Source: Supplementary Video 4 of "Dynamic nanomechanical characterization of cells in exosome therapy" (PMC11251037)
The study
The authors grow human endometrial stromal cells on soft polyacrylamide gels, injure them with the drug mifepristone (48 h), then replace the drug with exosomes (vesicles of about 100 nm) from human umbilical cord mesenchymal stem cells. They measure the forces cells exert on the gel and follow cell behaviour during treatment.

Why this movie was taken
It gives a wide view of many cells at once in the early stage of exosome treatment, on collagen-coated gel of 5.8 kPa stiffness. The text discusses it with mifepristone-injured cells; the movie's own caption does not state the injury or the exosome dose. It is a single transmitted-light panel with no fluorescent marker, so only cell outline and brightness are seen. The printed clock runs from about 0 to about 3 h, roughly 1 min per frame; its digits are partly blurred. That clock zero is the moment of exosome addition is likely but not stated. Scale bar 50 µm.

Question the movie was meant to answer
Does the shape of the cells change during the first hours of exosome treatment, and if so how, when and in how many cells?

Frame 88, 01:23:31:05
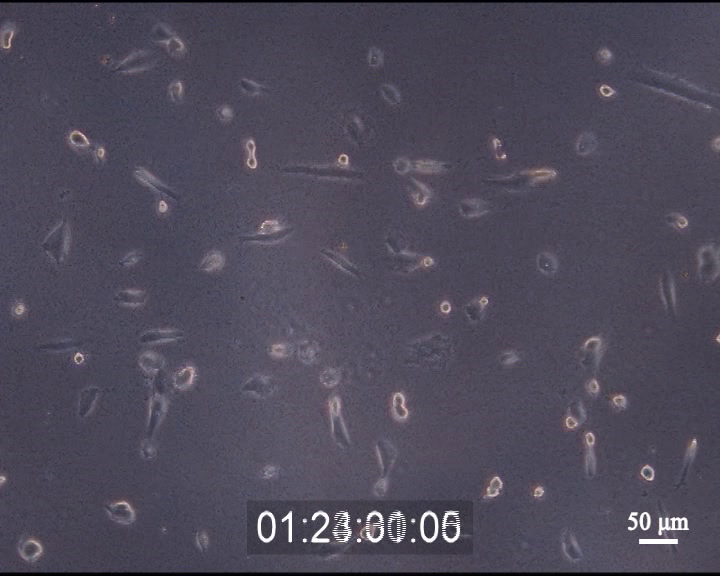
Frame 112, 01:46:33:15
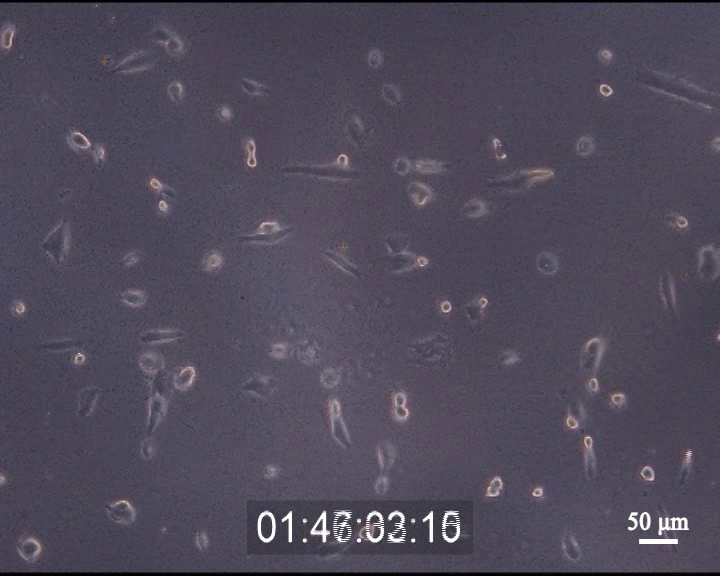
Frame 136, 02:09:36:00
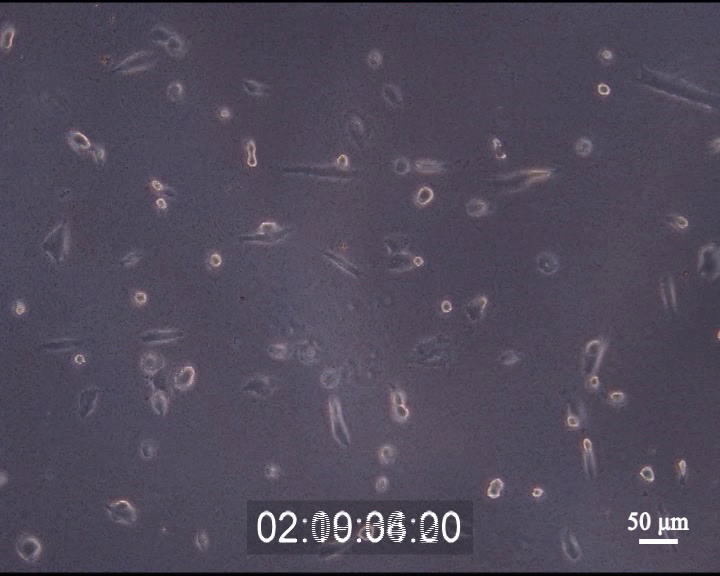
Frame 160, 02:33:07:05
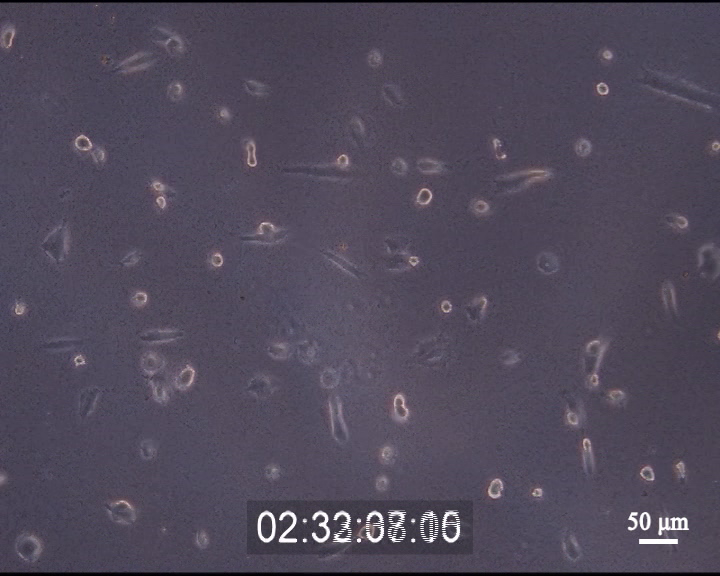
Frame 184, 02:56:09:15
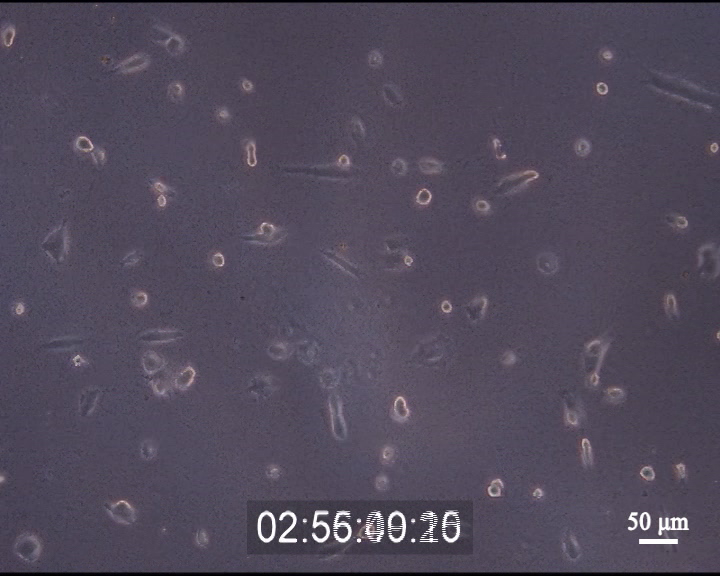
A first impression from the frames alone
A rounded cell glides steadily tens of micrometres toward a neighbouring elongated body, long after it rounded. Seen: this cell is a bright ball by about frame 16. It moves little until about frame 86, then shifts at a nearly even pace toward the elongated dark body beside it until the last frame. I estimate roughly 25-35 µm over about 1.5 h. The isolated bright ring just below and the two-lobed cell move only a few micrometres the other way, so stage drift does not explain it. The notes treat rounded cells as staying in place. Inference: a residual tether or retraction fibre could be reeled in, the ball could be carried on its neighbour, or the bright ball and dark body could be one cell gathering itself. Any of these would imply live contractile activity well after rounding. A passive, elastic tether should slow as it shortens, which the even pace does not suggest.

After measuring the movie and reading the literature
"Gliding ball" may be a crawling cell's rear
A bright round body moves 25 micrometres in about an hour and a half toward a flat sheet it touches, most simply because it is the rounded rear of one cell being drawn up behind its own flat front, although no label shows that the two belong to one cell.

The tests that matter most could not be run: no label shows whether the ball and the flat sheet beside it are one cell, and no force or inhibitor record exists for this cell. My first claim, that their distance never shortens, was wrong.

The movement itself is real. The ball travels 25.5 µm in frames 86-188, about 98 min, at 0.26 µm/min, with no overall slowing. The ring below moves 1.5 µm and registration shows almost no drift. The reader missed an earlier move of about 15 µm in frames 16-50, followed by a pause until about frame 83. Pace is even only on average, 0.17-0.42 µm/min. Nor is it unique: 5 of 18 tracked bodies moved over 10 µm in the same frames, some while still rounding.

The ball sits at the tip of a V made by the bright edges of a flat sheet. The sheet's lower tip, found by threshold, moves at 0.22 µm/min during the ball's pause, when the ball makes 0.06. Later, in frames 98-182, the tip makes 0.13-0.16 and the ball 0.257, so their distance falls from about 42 to 30 µm. Front first, rear later is how an ordinary crawling cell moves, and the speed lies in the range plotted for exosome-treated cells.

Evidence against is substantial. A seed-free velocity scan of the sheet was inconclusive, though it handled the ball, the still ring and the still upper body sensibly. The dark interior hardly moves late. Seeded traces disagreed with one another. At two other sites, x 480, y 300 and x 155, y 185, the flat part seems to stay while the bright body approaches it. Reeling toward an anchored flat part therefore stays open, as does a separate ball stuck to a neighbour. I put one cell gathering up its rear at about 55%, separate ball 22%, active tether 17%.

The source paper shows rounding with higher traction, Rho activity and recovered motility, but in what I read and in Figs 2-6 does not describe travelling round bodies. The supplement's pictures could not be opened. Nearest known result is the rear-positioned mass and contractile rear retraction of fibroblasts (PMC7463699). What is seen is one body moving and closing on its sheet; contraction as the cause is inferred. I make no claim about rounded cells in general. The finding is true but mostly ordinary.

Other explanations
1) Separate rounded cell attached to or carried on the flat cell (about 22%). For: discrete ring, isolated rings exist in the field. Against: sheet edges run into it from frame 1 on. Not excluded.
2) Body reeled in by residual tether or retraction fibre toward an anchored flat part, the first reader's reading (about 17%). For: the gap does shorten by about 12 µm after frame 98, the dark interior is nearly still late, flat parts at the two other sites seem to stay, and pace does not slow. Against: the tip advances too, notably during the ball's pause; no thread is resolved and the ball abuts the sheet.
3) Passive recoil of an elastic link (about 5%). Against: no slowing, but a viscous or clutch-limited link was not tested.
4) Drift, focus or compression (<1%): neighbours and registration stay still.
5) Ball floating free (<1%): neighbours still, direction constant.

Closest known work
Nearest opened paper: PMC7463699 (passages), fibroblasts with mass and nucleus toward the rear, rear retraction by actomyosin and RhoA. Same front-sheet/rear-body layout; differs in cell, no drug injury, no phase-bright ball. PMC10165398 (passages): interphase rounding by actomyosin with retraction fibres left behind and slipping adhesions; same contractile rounding, no later translocation in passages read. PMC11251037 (source, opened): same cells, rounding with traction and restored motility, no moving round body described. Abstract only: PMC3086868 (keratocyte shape and adhesion), PMC11802916 (lamellar front and cortical rear in fly macrophages). Left as new: only one example of a ball-shaped rear closing on its sheet during this treatment.

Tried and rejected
First crops missed the target because the thumbnail header offset was not removed; two scripts failed. Drift rejected. My earlier statement that the front-ball gap does not shorten is withdrawn (a check against). Seed-free velocity scan of the sheet inconclusive: even empty background returned limit values, though with very low scores. Even pace does not by itself separate the rivals. Searches found no report of travelling rounded endometrial stromal cells, which is a limited search.

